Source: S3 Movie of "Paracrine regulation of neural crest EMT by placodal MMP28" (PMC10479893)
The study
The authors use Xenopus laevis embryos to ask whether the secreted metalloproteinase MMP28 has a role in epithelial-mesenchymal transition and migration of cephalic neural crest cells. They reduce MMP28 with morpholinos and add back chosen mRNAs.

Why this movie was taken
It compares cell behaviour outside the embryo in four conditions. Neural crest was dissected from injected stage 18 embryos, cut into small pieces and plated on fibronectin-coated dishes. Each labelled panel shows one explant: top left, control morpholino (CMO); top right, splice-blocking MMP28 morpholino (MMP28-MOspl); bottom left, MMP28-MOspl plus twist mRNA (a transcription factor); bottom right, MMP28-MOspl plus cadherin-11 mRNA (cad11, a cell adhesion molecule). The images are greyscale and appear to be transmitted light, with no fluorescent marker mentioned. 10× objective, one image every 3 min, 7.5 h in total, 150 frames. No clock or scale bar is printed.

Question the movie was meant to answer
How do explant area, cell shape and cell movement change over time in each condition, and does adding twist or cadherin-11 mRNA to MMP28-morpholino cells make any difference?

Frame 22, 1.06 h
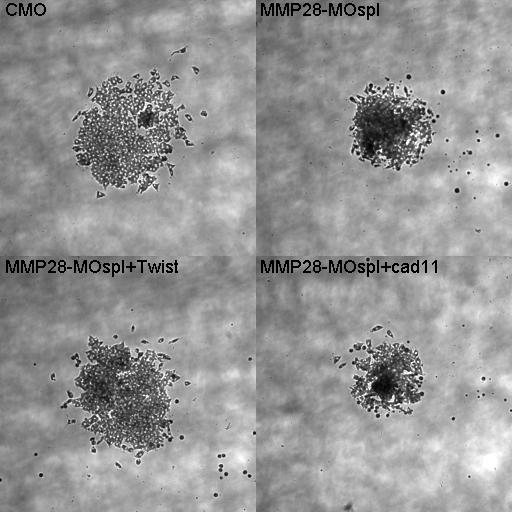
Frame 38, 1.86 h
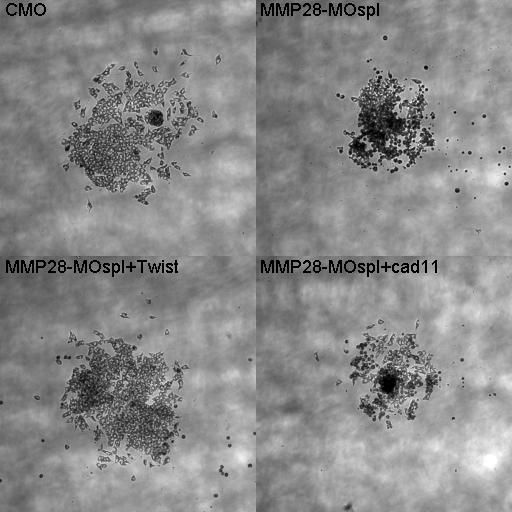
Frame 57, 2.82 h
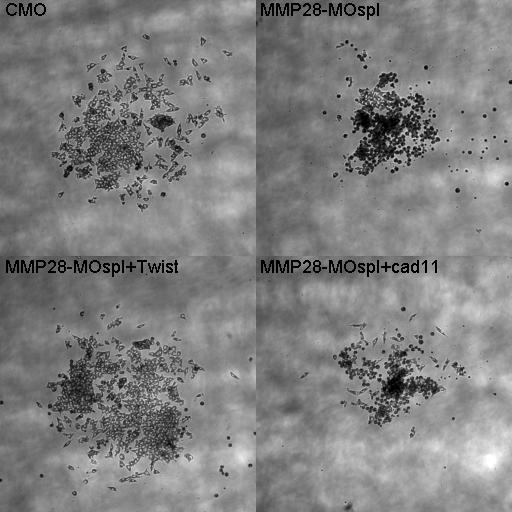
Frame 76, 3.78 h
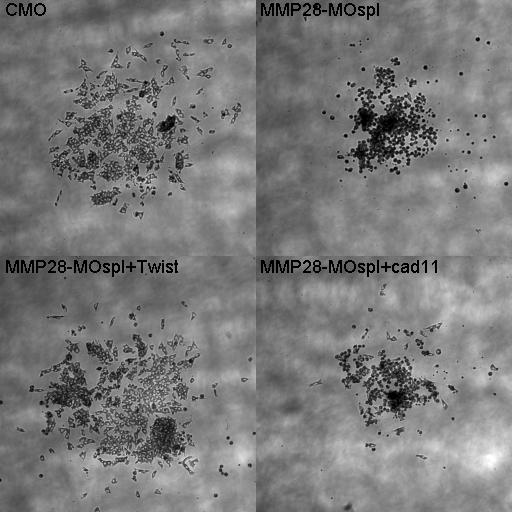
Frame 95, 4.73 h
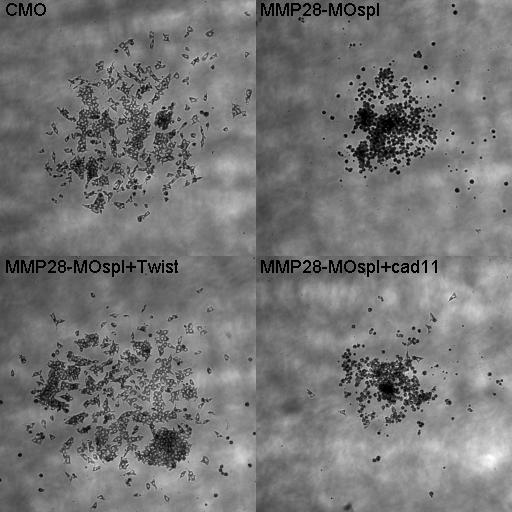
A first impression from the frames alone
MMP28-morpholino cells spread first, then lose their flat shape and become motionless. Frames: the mound flattens to about three times its starting footprint, with flat, angular rim cells until about 1.7 h. From about 1.5 h cells round up into beads, and the last translucent patch is gone by about 3.3 h. Neighbours nearly stop changing places between about 3 and 5 h and hold the same pattern to the end. Inference: the late defect is in maintaining adhesion, motility or survival. A simple failure to start EMT or to attach would not look like this. The background does not predict a biphasic outcome, and spontaneous death of this explant remains a serious alternative.

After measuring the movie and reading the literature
MMP28-depleted crest cells spread, round up, stop
In the one explant filmed, neural crest cells with reduced MMP28 first spread and moved, then rounded up and mostly stopped over the next hours; the authors already describe the loss of movement in their published reply to reviewers.

One filmed MMP28-MOspl explant, and only one, shows this behaviour. No test of cell viability exists for the late, immobile stage, and 0 of 6 explants made with the other MMP28 morpholino behave this way. The finding should be read within those limits.

The cells do spread first. The mound loosens into a sheet with angular rim cells mixed with round ones. The footprint doubles by 1.5 h and reaches 2.8 times the start by 3.15 h. During the same period cells become dark beads, starting in the lower part; the last translucent patch goes at about 3.8-4 h. Spreading and rounding overlap, and a contrast step near frame 28 makes an exact onset unsafe. No single cell was followed from flat to round.

The arrest is gradual. Of 173 spots present at the end, 62 had held their place since 3.5 h, 97 since 5 h and 134 since 6.45 h. In the control panel the count since 5 h is 0 of 291. A second measure agrees: the share of spots still in place after 15 minutes rises from 0.18 at 1.2 h to 0.80 at 4.8 h, and stays at or below 0.15 in control and twist panels. The single cad11 explant arrests too, between about half an hour and 1.6 h later depending on the measure.

Failing adhesion and motility is the likeliest cause, at about even odds. Cadherin-11 and twist are low in MOspl explants, the twist explant keeps moving, and crest without cadherin-11 rounds off. Several facts speak against it or limit it. MOatg explants do not freeze, and their mean area still rises at 6 h. cad11 does not prevent the arrest. Integrin alpha5 and beta1 are not significantly changed. TUNEL was done in embryos, and nuclei were viewed at 3 h, so death of this explant is not excluded.

The core is already in print. The paper calls the cells round and plots a flattening area curve over 10 explants. The reply to reviewers says MMP28-MO and cad11 cells 'fail to sustain motility throughout the footage', with a plateau at about 4.5 h. Fig 3i shows other MOspl and cad11 explants at end points only. What remains is the order and timing of the shape change in one explant. Interest is low.

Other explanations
1. Death or poor health of this explant (dissection, toxicity, thick piece), about 0.35. For: near-debris immobility, loose round cells at t0, absent in 6 of 6 MOatg explants. Against: 1 twist explant keeps moving; patchy, hours-long arrest; no gross fragmentation at this resolution; TUNEL not raised overall versus Sf3b4, although Fig S3c shows somewhat more MOspl than CMO embryos in the 10-dot class. Not excluded.
2. Weak adhesion from the start with passive loosening, about 0.12. For: round cells from t0; smaller starting footprint; the authors state an initial spreading defect. Against: angular moving cells at 1-2 h and low positional persistence at 1.2 h (0.18).
3. Imaging artefact as cause of the arrest, under 0.02: no drift or duplicates; other panels keep moving. It can bias the apparent onset of rounding.
4. Crowding or used-up substrate, about 0.02: free dish surrounds the mass and the larger CMO and twist explants keep moving; untested.

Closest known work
PMC10479893 (source, opened) is nearest: same movie, loss of sustained motility, plateau and rounding already stated. Left over: the flat-to-round order and the time course in one explant.
PMC4786774 (opened): cadherin-11 morphant Xenopus crest on fibronectin rounds off, blebs and loses paxillin focal adhesions; same end shape, fixed cells, no late reversal in the passages read.
PMC4920151 (opened): DS-epi1 morphant crest is round by 30 min and never spreads; same end state without the early spreading.
PMC3225336 (not opened, abstract only): MMP28 overexpression protects airway epithelial cells from apoptosis; a lead for the survival rival.

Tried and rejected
Early texture-area thresholding was distorted by background contrast and replaced by a normalised footprint. LoG bead counts rise in every panel and drop at the contrast step, so they are not evidence of rounding. Whole-panel correlation in S1/S2 is not comparable across resolution; it was replaced by spot persistence at matched 6-min sampling, with loose S1 debris as a static positive control (about 0.94). My earlier statement that cad11 arrests about two hours later was too large: 1.6 h by half-rise, 1.6 h by the 0.5 crossing in a check, and only 0.55 h by the median per-spot arrest. Tracking single cells from flat to round was not possible with this resolution and crowding. Searches for a spread-then-round crest phenotype found only never-spread or rounded endpoints.

